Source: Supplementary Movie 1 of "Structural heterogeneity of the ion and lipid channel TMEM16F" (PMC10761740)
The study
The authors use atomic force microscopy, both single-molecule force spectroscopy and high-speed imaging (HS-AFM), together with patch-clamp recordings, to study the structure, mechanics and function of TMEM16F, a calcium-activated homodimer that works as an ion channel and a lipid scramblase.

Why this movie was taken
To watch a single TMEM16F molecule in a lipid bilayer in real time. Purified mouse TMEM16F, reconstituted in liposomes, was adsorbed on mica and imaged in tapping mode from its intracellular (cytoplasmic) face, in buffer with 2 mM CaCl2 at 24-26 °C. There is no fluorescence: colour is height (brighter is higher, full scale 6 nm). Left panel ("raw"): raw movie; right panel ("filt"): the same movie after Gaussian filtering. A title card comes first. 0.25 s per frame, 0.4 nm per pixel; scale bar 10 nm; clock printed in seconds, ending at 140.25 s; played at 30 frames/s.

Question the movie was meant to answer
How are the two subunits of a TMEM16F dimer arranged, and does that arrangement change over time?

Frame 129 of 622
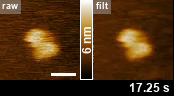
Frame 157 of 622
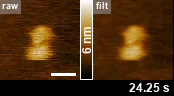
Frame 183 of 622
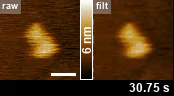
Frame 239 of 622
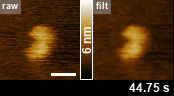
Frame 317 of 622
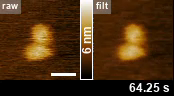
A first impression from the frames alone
In one orientation, spacing and relative height seem to vary together: wide with the lower domain taller, close with the upper taller. Seen: in this orientation the dimer is wide with the lower domain taller at 38.25 s, 82.25 s and 89.25 s, and close with the upper domain taller at 17.25 s, 95.75 s, 122.25 s and 126.75 s. At 95 s the spacing and height order change together without a turn. Inference: spacing and height may report two states of the dimer. A rigid whole-dimer tilt is a poor explanation: a 0.4 nm height difference over 7 nm needs only about 3 degrees, which barely changes projected spacing. Exceptions exist (20.25 s is wide with nearly equal heights), and the height order at about 7 nm in the other orientation differs between 0-14 s and 24-28 s.

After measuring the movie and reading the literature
Spacing and height change together only sometimes
In one orientation of a single TMEM16F pair, one half tends to stand about 0.5 nm lower when the halves are further apart, but only one clear step changes both at once, and elsewhere in the movie the two change separately.

TMEM16F is a pair of identical subunits whose cytoplasmic domains appear as two bumps under the AFM tip. The first reader saw that, in one orientation, widely spaced bumps go with a taller lower one and close bumps with a taller upper one, and suggested two states of the dimer.

What could not be tested comes first: trace against retrace, rotated scans, changed tip force and more dimers at constant calcium are not in the files. The result concerns one molecule, and its cause is untested.

The trend is in the pixels. Over 134 frames in that orientation, spacing and height difference correlate at rho 0.62; none of 118 circular shifts equals it, though one reaches 0.57. It survives local re-zeroing and a line-maximum measure. At 95 s spacing falls from 7.9 to 6.4 nm as the upper domain rises from 3.03 to 3.53 nm, without a large turn.

It is narrower than described. The lower domain stays put; only the upper one changes. The rule holds in 96 of 134 frames. It lies mostly between about five bouts, with rho only 0.15 inside them. Overlap would have the wrong sign, and a see-saw tilt should move the lower domain too.

The two-state reading fails because the quantities come apart. With the same axis and nearly the same spacing, the upper domain is 3.77 nm high at 10-14.5 s and 3.18 nm at 23-28 s; at 67 s spacing widens by 1 nm with heights unchanged. Automatic step finding links only 1 of 3 upper-height steps to a spacing step. In the other orientations there is no correlation. In Supplementary Movie 2 a subunit rises while spacing increases.

Some results point the other way. Bout averages still correlate (rho 0.57, p=0.04), and frame-to-frame changes in this orientation do so weakly (rho 0.19, p=0.03), more strongly in two bouts. Coupling limited to this arrangement is therefore possible, at about 17%.

The paper already shows compact and loose arrangements in this movie (Fig. 3) and, for Movie 2, subunit heights over time with independent motion (Fig. 4e,f). Figs 2, S1 and S7 do not relate height to spacing. The authors allow that the tip may sometimes help conversions. What is left is modest: a one-sided height change like that of Movie 2, here at constant calcium, in one dimer. After 117 s the two subunits may have exchanged places, which affects 46 of the 134 frames.

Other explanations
1. Two concerted states of the whole dimer (first reader), about 8%. For: 95 s step, rho 0.62. Against: 2 of 3 upper-height steps have no spacing step; both dissociations; absent in other orientations; opposite trend in Movie 2.
2. Real coupling confined to this interface arrangement, about 17%. For: same data, plus the weak frame-to-frame correlations here. Against: about five bouts, one joint step, one molecule.
3. Tip force lowering a softer or more mobile upper domain when loose, about 5% as a separate explanation. Untested: no force change or retrace. The authors concede the tip may occasionally facilitate conversions. It could also be the physical cause under the best explanation.
4. Rigid tilt about the dimer centre, about 2%. It should lower one domain as it raises the other, but the lower stays 3.4-3.55 nm, and upper and lower are uncorrelated (rho -0.03, p=0.72). A tilt pivoting on the lower domain is not excluded by this.
5. Lobe overlap, about 1%. Sliding the fitted lobes 1.3 nm together adds 0.05 nm (upper) and 0.19 nm (lower) if additive, nothing for a maximum rule: wrong sign.
6. Flattening, about 2%. Line-by-line median levelling was used, but re-zeroing at lobe rows leaves the result (row difference -0.009±0.071 nm).
Identity caveat: at 117 s the axis jumps 122->44 deg in one decoded interval, so upper and lower may be swapped afterwards. This affects the 117-140 s bout, 46 of the 134 frames, but not the dissociations or the 95 s step.

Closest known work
PMC10761740 (source, opened): nearest. Same protein and preparation; compact/loose exchange in Movie 1 and single-subunit height states with independent motion in Movie 2. Left as new: heights in Movie 1, a one-sided height change at constant 2 mM Ca2+, and its relation to spacing (one molecule).
PMC6414204 (opened at passages): mTMEM16F cryo-EM; the models were refined with symmetry between subunits constrained, so it could not show the asymmetry discussed here.
PMC9484709 (opened at passages): simulations in which the groove of one protomer opens as Ca2+ near the dimer interface is destabilised. Same: single-protomer change linked to the interface region. Differs: no domain height or spacing in the passages read.
PMC6927688 (HS-AFM of CorA): search abstract only, not opened.
Searches showed no paper on height-spacing coupling in TMEM16.

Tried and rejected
Smoothed-peak spacing failed near-horizontal, so centroid and Gaussian-fit spacing were used. Ordinary p-values on pooled frames rejected because neighbouring frames are not independent; circular shifts, bout averages and automatic step finding used instead. The 14.6 s drop alone (4 frames) was dropped as main evidence because it reverses at 16.75 s. Overlap, flattening and centre-pivot tilt tested and rejected as main causes. Mixture model: one upper-height population preferred (BIC 57 vs 70), so even two discrete heights are not established. With the loosest step penalty one extra near-coincidence appears (22.25/23.25 s), in the opposite direction to the claimed coupling. The 'filt' panel is the same data, not a repeat.

